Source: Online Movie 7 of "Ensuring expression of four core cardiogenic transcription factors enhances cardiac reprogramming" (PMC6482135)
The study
The authors use retroviruses to make mouse embryonic fibroblasts express sets of heart transcription factors, and compare three factors (Gata4, Mef2c, Tbx5; GMT) with four (the same plus Hand2; GHMT) as a way of turning fibroblasts into cardiomyocyte-like cells.

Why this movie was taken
It is one of a set of live-cell movies of GMT or GHMT cells; this one is GHMT. The fibroblasts come from Titin-eGFP knock-in mice, in which eGFP is inserted in an M-band exon of the sarcomeric protein titin. Green therefore reports titin and, where sarcomeres are assembled, their M-bands. Cells were filmed two to three weeks after transduction. The GHMT vectors also carry mCherry and tagBFP, but only green is seen here. Single panel, 30 frames, 512 by 512 pixels. Frame interval is not stated, and no clock or scale bar is seen in the first and last frames.

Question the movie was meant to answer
How is titin arranged in these living four-factor cells, and what, if anything, does it do over time without added stimulation?

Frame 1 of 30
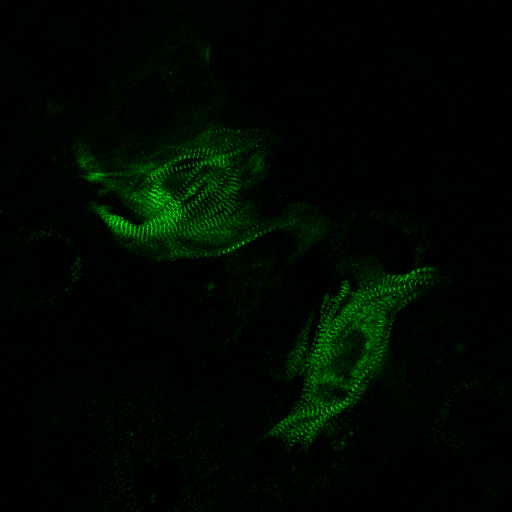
Two fibroblast-derived cells have built the contractile machinery of striated muscle, two to three weeks after receiving Gata4, Hand2, Mef2c and Tbx5. Titin runs from Z-disc to M-band in each half-sarcomere, and its eGFP sits at the M-band end, so each regular stripe marks the middle of one sarcomere and the gap between stripes reads sarcomere length. In the upper cell, myofibrils run in several directions, curving around a dark central area and converging into a thick bundle at one tapered end, while a single beaded myofibril follows the lower edge. In the lower cell, they run mostly along the long axis, around dark ovals that are probably nuclei. Hazier titin between and beyond the striations may be not yet assembled, or simply out of focus. Surrounding cells show only faint signal, so assembly varies widely from cell to cell.

In cardiomyocytes, a calcium rise frees actin for myosin, filaments slide, and M-bands draw closer together; relaxation separates them again. Spontaneous beating also needs a cell-intrinsic or neighbouring source of calcium release or excitation. Stripes alone cannot show that this coupling exists. The coming frames test whether the sarcomeres shorten and re-lengthen unprompted; one still cannot say whether they are now relaxed or contracted.

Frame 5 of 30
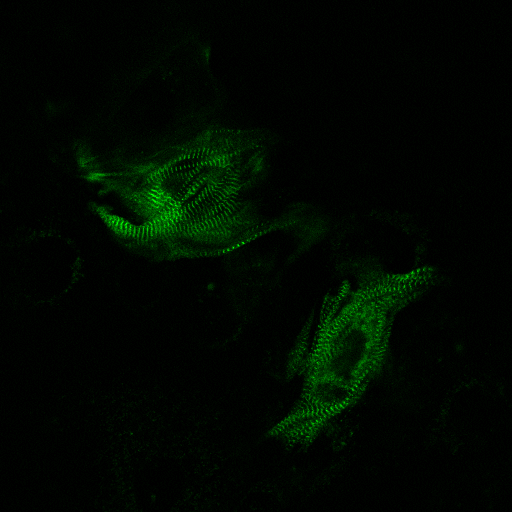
The upper cell twitches once in this interval, unprompted. In frame 4 the base of its tapered bundle and the adjoining fan of oblique myofibrils are pulled together toward the far side of the fan, by up to about half a sarcomere length, and by frame 5 every M-band is back in place. The pull is uneven: M-bands in the outer fan draw closer by a few percent, while those along the tapered bundle are spread by about two percent. The fan's sarcomeres are therefore probably shortening actively and stretching the bundle in series with them, as the elastic part of titin would allow before recoiling.

The lower cell, the beaded edge and the faint structures at the same level stay still, so this is not a shift of the dish or of focus. The displaced zone is cut off nearly straight across the cell, rather than along a myofibril. If the image is scanned line by line, the cell rose and relaxed within roughly a tenth of a frame, and parts scanned before or after it may have moved unrecorded. A calcium release that briefly lets myosin pull actin is the likely trigger, but titin does not report it. The cell edge hardly moves, so the ends are probably anchored.

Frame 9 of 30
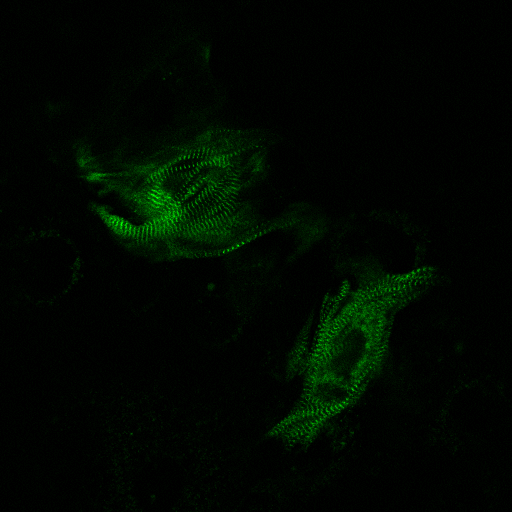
Both reprogrammed cells are at rest over this interval, and no further twitch is caught. The upper cell's M-bands in the fan of oblique myofibrils and in the tapered bundle, which were pulled aside in frame 4, sit within a small fraction of a sarcomere length of where they lay before it. The lower cell also keeps its outline and striations.

This return says that the twitch left the lattice intact: no stripe is lost, and no run of sarcomeres stays overstretched. Recoil of stretched titin, together with pull from anchored ends, probably restores resting length once myosin lets go. The slight differences among the oblique myofibrils between frames are no larger than those in the still lower cell, so I do not count them as local activity. The quiet spell shows that the cell is not twitching in every frame, but it does not give a beat interval. A twitch lasting about a tenth of a frame could occur while another part of the field was being scanned and leave no trace.

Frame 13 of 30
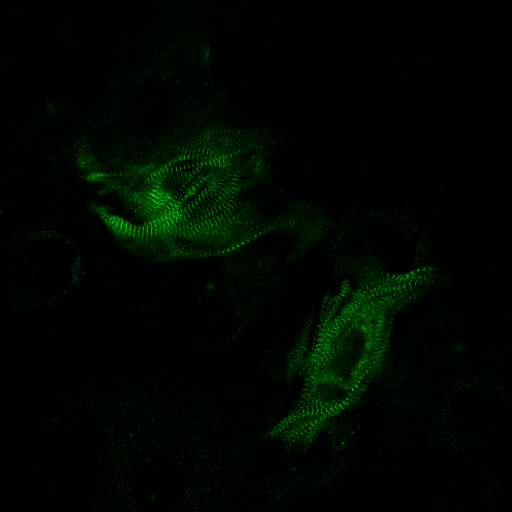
The upper cell twitches a second time, in frame 11, and has relaxed by frame 12. This time the movement is caught in the myofibrils around the dark central area: the bundle curving beside it, the thin strip along the narrow cleft and the nearby oblique myofibrils all shift toward the far side of the cell, by up to roughly a third of a sarcomere length. Myofibrils on that far side move slightly the opposite way, so the sarcomeres between them are drawn together. The lower cell and the anchored process at the upper cell's end do not move.

The tapered bundle and lower fan, displaced in the first twitch, are near rest here, and the parts moving now were still then. Two separate local contractions could do this. More simply, the whole cell twitched both times, and line-by-line scanning caught a different strip of it each time. The pull has much the same direction in both, as expected if the same myofibrils are recruited again. A repeat makes spontaneous activation much more convincing than one event, though two twitches give no reliable rate.

The lattice gains or loses no visible myofibril. In cultured muscle cells, titin exchanges in and out of sarcomeres over hours (PMC11651650), which steady stripes would hide.

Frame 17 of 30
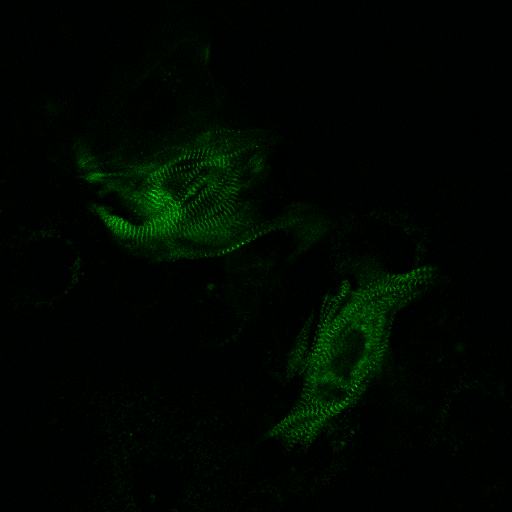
Both reprogrammed cells are mechanically quiet again, and their sarcomeres hold the resting length to which the upper cell returned after its twitch in frame 11. The dark central area and the narrow cleft beside it, both edged by myofibrils that moved in that twitch, keep their shape, as do the tapered bundle and the lower cell's striations.

The even spacing also helps to identify the state. In the twitches, some sarcomeres shortened while others in series were stretched; here no such unevenness appears. Steady spacing between twitches is therefore more likely to be relaxation, with low calcium and few myosin heads pulling, than a sustained isometric contraction, although some steady tension across anchored ends remains possible. Titin-eGFP is about a fifth dimmer than at the start in both cells alike, with no stripe disappearing. An equal loss in two separate cells fits bleaching better than sarcomere disassembly.

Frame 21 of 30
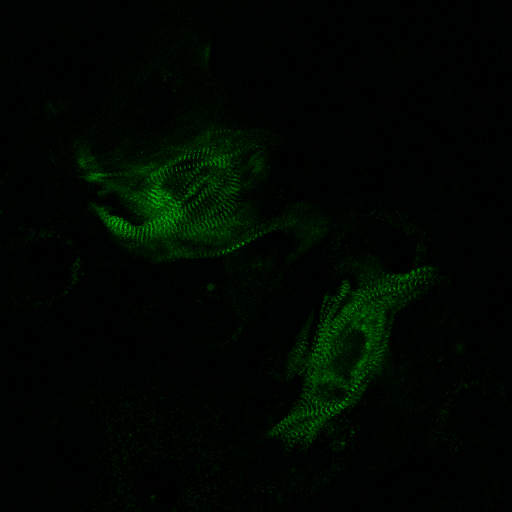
Neither reprogrammed cell is caught twitching over this interval, and the sarcomeres hold their resting length. The beaded myofibril along the upper cell's lower edge keeps its spacing and the edge keeps its curve. That edge was still in frame 4 too, when myofibrils just inside the cell were pulled aside. It may be firmly attached at both ends, or only weakly joined to the fan, or it may have been imaged just after the cell relaxed; the movie does not separate these. Stillness at the edge is thus a poor test of whether the cell as a whole is active.

In stem-cell-derived cardiomyocytes, stiffer substrates reduce shortening of the whole cell while individual sarcomeres go on moving in a tug-of-war (PMC13574337). A small twitch inside an almost fixed outline, as seen in frames 4 and 11, is what such anchoring would produce. The lower cell's striations, including the narrow myofibrils splayed along its side, also stay put. It was not tugged by the upper cell's twitches either, so the two cells show no sign of being mechanically linked.

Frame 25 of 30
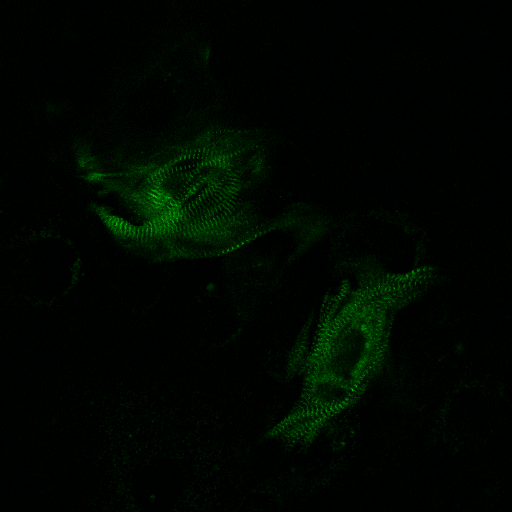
Both reprogrammed cells stay at rest, with no twitch caught in either one. M-bands in the upper cell's tapered bundle, along its beaded edge and among the oblique myofibrils beside the narrow cleft keep their positions, as do those in the lower cell. These are the same oblique myofibrils that were displaced by a clear fraction of a sarcomere in frame 4, so a comparable shift here would stand out; the small differences seen are far below it.

The two cells therefore differ in what has been seen: both have assembled ordered sarcomeres, but only the upper one has contracted. In other four-factor cultures, about a third of the cells made cardiac troponin T within days, yet fewer than one in twenty infected fibroblasts went on to beat (PMC4579788). Beating needs calcium handling as well as organised contractile structure (PMC6800441), and the lower cell may lack the former, but it could also twitch rarely or between scanned lines. Nothing in this movie reports calcium or voltage. Titin's continued dimming without lost stripes still fits bleaching.

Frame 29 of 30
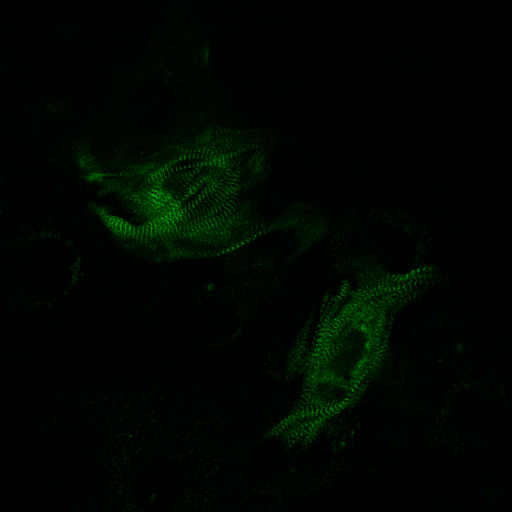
Both reprogrammed cells hold their resting arrangement, with sarcomeres assembled and in register. M-bands on both sides of the upper cell's narrow cleft, along its lower edge and in the lower cell's splayed myofibrils keep their spacing, and no displacement like those of frames 4 and 11 returns.

The upper cell has thus been caught twitching twice early on and not since frame 11. That could mean that its activity is slowing, for instance through light damage or loss of calcium from its stores, but chance is as good an explanation. Each twitch lasts only a small part of a frame, and one that falls while the scan is outside the cell would be missed, so two is a minimum count. Titin-eGFP has fallen by about a third in both cells while the stripes remain, so the lattice looks undamaged. A fast line scan along one myofibril, with a calcium reporter, would give the true beat rate and show whether calcium release precedes each shortening.

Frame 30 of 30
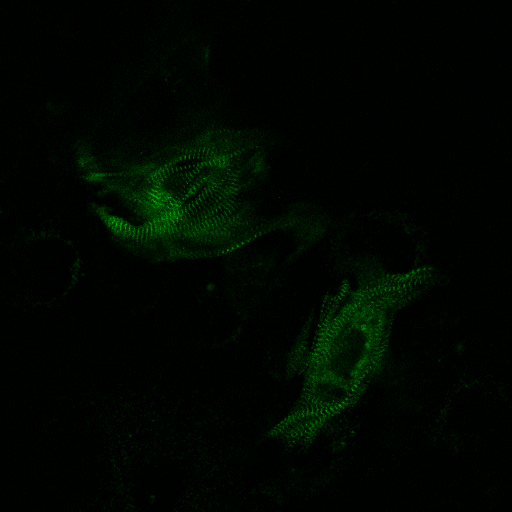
Both reprogrammed cells finish the movie at rest. The M-bands of the upper cell's tapered bundle, the beads along its lower edge and the lower cell's striations all keep their spacing and position over this last step, and the oblique myofibrils beside the narrow cleft show no shift beyond frame-to-frame variation.

Overall, the upper cell has shown that its titin lattice belongs to working sarcomeres: twice, in frames 4 and 11, its myofibrils were pulled aside by a fraction of a sarcomere length and were back within one frame, without stimulation being reported. Its sarcomeres return to the same length and its stripes outlast the bleaching, so these weak twitches do not visibly disturb the lattice. The lower cell is at least as well striated but was never caught moving. Ordered titin by itself therefore does not predict which cell will be seen to contract. What triggers the twitches, and whether the lower cell lacks that trigger or merely fires at unrecorded moments, titin cannot say.

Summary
Mouse embryonic fibroblasts given Gata4, Hand2, Mef2c and Tbx5 have organised titin into a striated lattice. The eGFP lies at titin's M-band end, so each stripe marks a sarcomere's middle and stripe spacing reports sarcomere length. The upper cell carries myofibrils in several directions, converging into a tapered bundle, with one beaded myofibril along its lower edge. The lower cell's myofibrils run mostly lengthwise around probable nuclei.

The upper cell twitches twice. In frame 4 its tapered bundle and oblique fan are pulled aside by up to about half a sarcomere length; in frame 11 the myofibrils around its dark central area move by up to about a third. Each time they are back by the next frame. In frame 4 the outer fan shortens by a few percent while the tapered bundle is stretched, and the cell edge hardly moves, which suggests anchored ends. The lower cell and nearby structures stay still, so neither event is a shift of dish or focus. No other twitch is caught in the 30 frames. Titin-eGFP dims by about a third in both cells alike without losing stripes, most simply through bleaching. Calcium release probably triggers the twitches, but titin does not report it. Elapsed time is unknown.

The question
Yes for arrangement: both cells hold titin in regular M-band stripes along myofibrils, aligned across much of each cell, with hazier titin between them. The lower cell is the more uniformly aligned.

Behaviour is answered for one cell. The upper cell's M-bands shift and return in frames 4 and 11 with no stimulus reported, so its titin lattice belongs to sarcomeres that contract spontaneously, though weakly. The lower cell was not seen to move. The beat rate cannot be read: each displaced zone is cut off nearly straight across the cell, as expected if the twitch lasts about a tenth of a line-by-line scan, so others could be missed and two is a minimum. Two cells cannot show how often four-factor cells beat, nor whether they beat more than three-factor cells.

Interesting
1. The two twitches appear in different parts of the upper cell. Line-by-line scanning of one whole-cell twitch at two moments explains this most simply, because the limits run across myofibrils and the pull has a similar direction. Separate local calcium releases are the alternative. My confidence in the first is moderate. Fast full-field imaging with a calcium reporter would decide.

2. In frame 4, the fan's outer sarcomeres shorten while the tapered bundle in series is stretched. In other cardiomyocytes, sarcomeres on stiff substrates pull against each other in this way (PMC13574337). The crossed, curving myofibrils of this cell could add to it, or the bundle may simply be less active. The opposite strains are small, so confidence is moderate. Softer or micropatterned substrates with traction-force imaging would test it.

3. The lower cell surrounds two dark ovals, which could be two nuclei. Binucleation is common in maturing mouse cardiomyocytes, but fusion or failed division could also produce it, and one oval could be a vacuole. Confidence is low to moderate. Compact bright bodies beside the larger oval, present from frame 1, and hazy titin around it may be newly made or degraded protein, out-of-focus light or autofluorescence. A DNA stain, EdU, LAMP1 staining, Z-stacks and a non-eGFP control would separate these.

